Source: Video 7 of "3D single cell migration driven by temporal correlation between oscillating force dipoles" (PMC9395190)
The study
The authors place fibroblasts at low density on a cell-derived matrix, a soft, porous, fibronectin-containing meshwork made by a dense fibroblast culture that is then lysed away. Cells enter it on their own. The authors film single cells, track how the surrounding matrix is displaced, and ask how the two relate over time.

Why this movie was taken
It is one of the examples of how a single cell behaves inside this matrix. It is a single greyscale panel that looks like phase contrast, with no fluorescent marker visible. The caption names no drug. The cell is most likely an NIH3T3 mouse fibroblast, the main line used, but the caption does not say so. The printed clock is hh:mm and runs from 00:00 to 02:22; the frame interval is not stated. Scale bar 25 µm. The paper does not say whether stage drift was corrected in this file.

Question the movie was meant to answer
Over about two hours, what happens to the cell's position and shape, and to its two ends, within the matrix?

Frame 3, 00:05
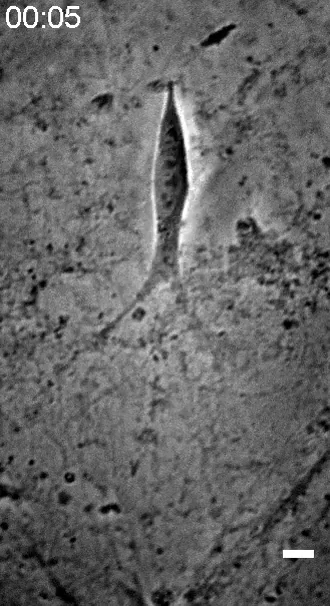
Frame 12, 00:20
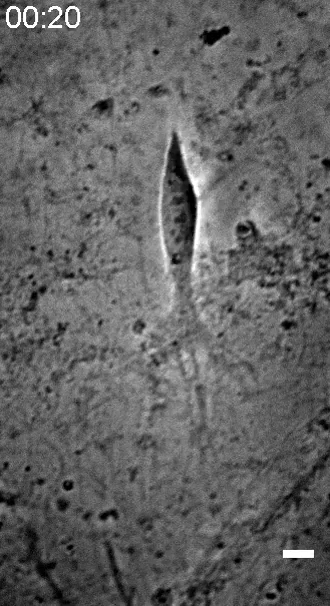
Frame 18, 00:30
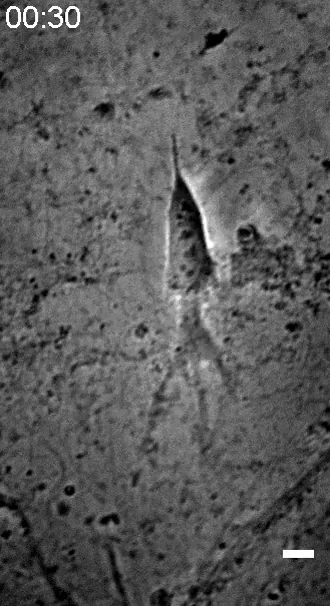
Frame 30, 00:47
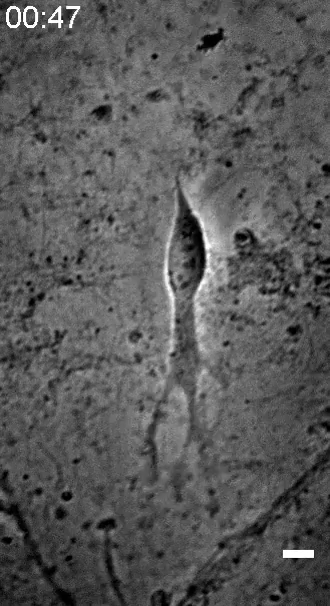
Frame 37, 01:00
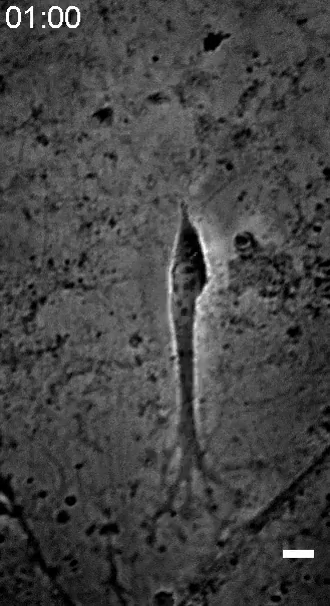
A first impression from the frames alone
Tail jumps tend to fall within minutes of losing a front branch, in either order. Seen: the tail springs forward by 00:07 and the oblique front branch is gone by 00:12. The oblique side process fades by 00:42 and the tail takes a quick step between 00:42 and 00:45. One front branch is lost between 01:57 and 02:05 and the tail shortens by 02:10. A fourth pairing, near 01:32 to 01:35, is weak because that branch may only have left focus. A counterexample is 01:10 to 01:15, when outer processes fade with little tail slip. Inference: the ends may share one tension, so loss of grip at one end changes the load at the other, or a cell-wide contractility pulse may weaken both. The tail is the first to go in one pairing and the branch in the others, so a fixed front-to-rear signal is not required. The events are few, so chance is possible.

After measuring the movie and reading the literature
Tail slips near branch losses: link not shown
In one crawling fibroblast the tail moves in by jumps and front branches come and go, but both are so frequent in this movie that their closeness in time cannot be told from chance.

What could not be tested comes first. No laser cut of a branch, no contractility reporter and no second scorable cell with clean events was available, so cause is untested. The one test that could be run, comparison with shuffled times, did not show an excess of pairing and has little power.

A spindle-shaped fibroblast crawls down the frame for 142 min, thin tail above and forked front below. The first reader noticed that tail jumps tend to fall within minutes of losing a front branch, in either order.

The single events are real. The file holds 58 distinct images 2.5 min apart and drifts by up to 24 px, so I corrected for drift. The tail then advances in 12 steps of 6.5 µm or more, against a median step of about 1.6 µm. The three named branches do disappear. In the first pair the branch retreats in the same interval as the large tail jump, so order is unresolved. In the last pair the tail waits about 12 min after detachment. The stated counterexample follows directly on a tail step.

Six of 7 branch losses lie within 5 min of a tail step, where chance gives 0.72 (p=0.33). The reader's pairs are 3 of 3, with p 0.11-0.40 depending on step threshold. Because the tail slips so often, 49-70% of the movie lies within 5 min of a step.

Several results go against a pure-chance reading. Pairing was above the chance mean in 16 of 18 overlapping settings, one setting reached p=0.05, and 5 of 7 losses are within one interval of a tail step. By rough arithmetic even 7 of 7 would not have been significant at 5 min. Results against coupling are the mixed order, three tail steps with no listed loss within 5 min, no rhythm in tail steps and no clear matrix rebound, the last from an unvalidated readout. Scoring was not blind, and one loss is partly focus.

Of five other movies, none gave a usable test; Video 5 shows one ambiguous co-occurrence.

The source paper already describes cycles at both ends with a lag in migrating cells, and extension after loss of focal contacts. I found no branch-versus-tail timing there, but several figures were not opened. A review reports uncorrelated force changes at the two ends in 1D; models with a global spring and front-to-rear Rho waves make coupling plausible.

Conclusion, for this cell only: jumps and losses are seen; a link between them is neither shown nor excluded.

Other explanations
(a) Shared tension between the ends (about 12%). For: same-interval events at 00:05-00:07 and 01:25-01:27; 5/7 losses within one interval. Against: no clear excess over shuffled times; 12-min delay after the clearest detachment; no consistent opposite matrix rebound (about 1 px, noisy, readout not validated on a known release).

(b) Cell-wide contractility pulses (about 13%). For: the paper reports contraction-extension cycles of about 8 min at each end. Against: the paper's migrating cells show non-zero lags between the ends; no rhythm in tail steps here (autocorrelation at most 0.18). At 2.5-min sampling and with few events, neither excludes pulses. No myosin marker.

(c) Focus or scoring effects creating much of the pairing (about 10%). For: the 01:27 loss is back by 01:32; brightness and sharpness vary; events were chosen by one viewer who knew the hypothesis. Against: the losses at 00:05-00:12 and 01:57-02:05 shorten progressively over several images, which defocus does not readily give.

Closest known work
Nearest: PMC9395190 (source, passages opened). Same cells and matrix; it relates front and back cycles in time through matrix displacement, and does not score branch loss or tail steps in what I read. What would be left as new is that event-level pairing, which is not shown here.

PMC11062138 (review, passages opened): stick-slip in 1D migration; states that traction changes at one end are not correlated with changes at the other (citing Han 2016), and that rearward protrusions affect front motion little. Differs in 1D geometry.

PMC12757058 (passages opened): branched HUVECs and macrophages on networks, arms coupled by a global spring, seesaw oscillations, stick-slip motion. Differs in cells and geometry; no branch-loss versus tail-step timing in what I read.

PMC7380942 (passages opened): Rho/Rac waves from front to rear trigger rear retraction. Differs in fixed direction, no branches.

PMC6863396 (abstract opening only): membrane tension and rear retraction in 3D.

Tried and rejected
Automatic ridge tracking of the tail failed in many frames by locking onto matrix spots; replaced by reading a registered kymograph. Matrix increments near each end were too noisy to show release. Tail-step autocorrelation showed no rhythm. Of 18 overlapping circular-shift tests, 16 lay above the chance mean and one reached p=0.05; not taken as evidence. Four other movies could not score the events.

